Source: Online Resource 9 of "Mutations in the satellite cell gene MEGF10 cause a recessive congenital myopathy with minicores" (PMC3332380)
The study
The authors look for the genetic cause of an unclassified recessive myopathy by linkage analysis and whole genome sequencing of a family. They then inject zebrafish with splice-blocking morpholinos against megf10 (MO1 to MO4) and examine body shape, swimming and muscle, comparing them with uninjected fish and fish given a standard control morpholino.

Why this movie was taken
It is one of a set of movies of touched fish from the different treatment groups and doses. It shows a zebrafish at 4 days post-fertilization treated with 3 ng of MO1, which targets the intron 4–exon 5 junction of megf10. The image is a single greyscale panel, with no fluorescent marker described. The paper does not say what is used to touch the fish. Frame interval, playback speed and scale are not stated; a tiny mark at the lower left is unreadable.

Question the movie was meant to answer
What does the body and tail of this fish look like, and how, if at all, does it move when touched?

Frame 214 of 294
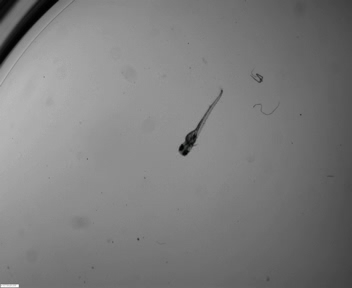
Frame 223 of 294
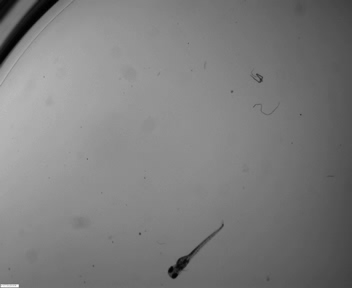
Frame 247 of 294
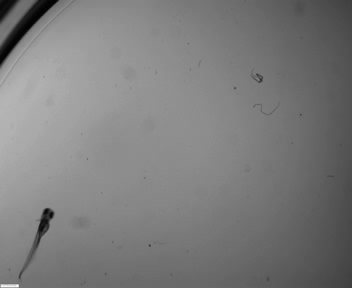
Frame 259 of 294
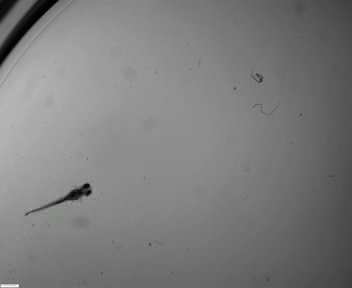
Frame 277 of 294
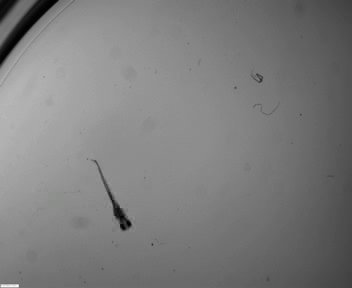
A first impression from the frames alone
Net turns go repeatedly to the same side, which is also the side of the tail-tip hook. Seen: comparing headings at successive rests, the larva turns clockwise as viewed in every bout whose start and end are both visible: slightly from 205 to 211, slightly net from 214 to 223, about 45° from 247 to 259, about 80–90° from 259 to 277, and about 15° from 277 to 291. The one opposite swing is the transient heading in the blurred picture at 217, which is reversed by 223. The off-screen reversal between 223 and 247 has unknown direction. With the larva roughly upright and heading that way, clockwise is the side toward which the tail tip hooks at 266, 277 and 291. Inference: a tail tip bent to one side would act as a rudder and yaw the head to that same side, so a small skeletal or muscle defect could bias swimming without weakening it. Established: healthy larvae also chain turns in one direction and can have individual turn biases, so a neural cause is equally possible. The notes describe the hook and the turns separately and do not link them. Only about five turns, from one fish.

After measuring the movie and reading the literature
Bent-tailed fish turns toward its tail-tip bend
In one gene-knockdown zebrafish larva, all four turns that can be measured between rests went to the side of its bent tail tip, but healthy larvae also string same-side turns together, so this cannot show that the bend steers the fish.

The link between tail bend and turning cannot be tested properly here: that needs many bouts from fish bent to either side. The one partial test available came out against it.

This larva, given a low dose of a megf10 morpholino, makes no swimming response to the first touches and then swims off. The first reader noticed that it keeps turning to one side, the side of its bent tail tip. Both parts are in the pixels. The movie shows each picture for six frames, so the swimming phase is only 18 pictures. Between sharp resting pictures the heading changes by 13, 45, 86 and 13 degrees, 4 of 4 clockwise. A proposed fifth turn starts from a blurred picture and is not counted. One blurred picture shows a 35-degree swing the other way, undone in the next. Two longer loops happen out of view.

In 9 of 9 measurements the last tenth of the tail bends to the clockwise side, by 12 to 35 degrees. The uninjected and control-morpholino fish stay within 7 degrees of straight.

The cause is untested. Healthy larvae repeat turns to one side (PMC4841782). With that paper's published probabilities for one fish, four turns all go one way in 39% of simulated runs, and the hook then has an even chance of matching. A rudder might be expected to act steadily, yet nearly the same hook precedes turns of 86 and 13 degrees. The wall could explain the first unseen loop but lies over a body length from the measured turns.

A more severely curved fish, in Resource 11, can be scored at every rest: 2 of 6 steps go toward its concave side and 4 of 6 away, by the shorter way. Most are large and touches intervene, so this is weak evidence, but it gives no support. My earlier draft quoted 3 of 4 from part of that movie; that was selective and is withdrawn. Resources 10 and 12 spin too fast for the sampling, and the controls leave the view.

The source paper reports bent tips and circling and includes circling among abnormal phenotypes; its muscle figures do not compare sides. Curved spines with circling are known in manganese-treated larvae, and individual turning bias in healthy ones.

What remains is a correct description of four turns in one fish, most likely ordinary turn chaining. A steering effect of the bend is not excluded.

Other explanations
1. Bent tip acts as a rudder or asymmetric thrust surface. About 15%. For: 4 of 4 turns and 9 of 9 hook measurements agree in this fish. Against: constant hook but six-fold range of turn; one opposite swing; in Resource 11, curved to image-left throughout, only 2 of 6 steps (+108, +124) go that way and 4 of 6 (-110, -117, -155, -34) go the other; five of these exceed 100 degrees, so the shorter way may be wrong, and probe touches intervene.
2. One-sided muscle weakness or tone causing both bend and bias. About 8%. For: Figs 3b and 4 show mildly abnormal muscle in 6 ng MO1 fish. Against: no left-right comparison, a different dose, and this larva swims off well.
3. Wall deflection. About 5%. For: at 193 the larva is 27 px from the fitted wall, so the first unseen loop may be wall-driven. Against: it is 106-243 px away at the measured turns, over one body length of about 78 px (fitted circle extrapolated beyond the visible arc).
4. Tracking, roll or duplication artefact. About 2%. Headings are evident by eye and controls measure near straight; roll alters the apparent size of the bend, and its side stayed the same in all nine measurements.

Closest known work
Nearest: PMC4841782 (opened, passages): healthy larvae chain turns to one side, 45% of bouts in streaks of five or more. Same turn pattern; no deformity. Left as new: only the coincidence of turn side with a tail-tip hook, in one fish.
PMC3332380 (opened; source): same fish, bent tip, and circling in more curved morphants; does not link sides in the passages read.
PMC8685292 (opened, passages): individual left or right bias, mainly after light loss, at 6-7 dpf; neural, no bend.
PMC4213728 (opened, passages): manganese-treated larvae with curved spines swim in circles, which the authors say could be caused by prolonged motor-neuron bursting; sides not compared in the passages read.
PMC7211845 (abstract opening only): effect of caudal-fin orientation on yaw torque in a boxfish model; a different animal, no deformity.

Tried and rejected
Corrected: my first draft quoted 3 of 4 turns toward the concave side in Resource 11, using only part of that movie. Counting every rest in a full re-run gives 2 of 6, which removes that support. Automated headings in Resources 10 and 12 jump by up to 170-176 degrees between pictures and were discarded as aliased. The hook could not be measured before touch: the mask failed at 144 and the larva lies on its side. Control fish leave after touch. Wall following rejected for the measured turns. The turn from 205 dropped as blurred. Searches on bend and turning found no direct test, but cover titles and abstracts only.

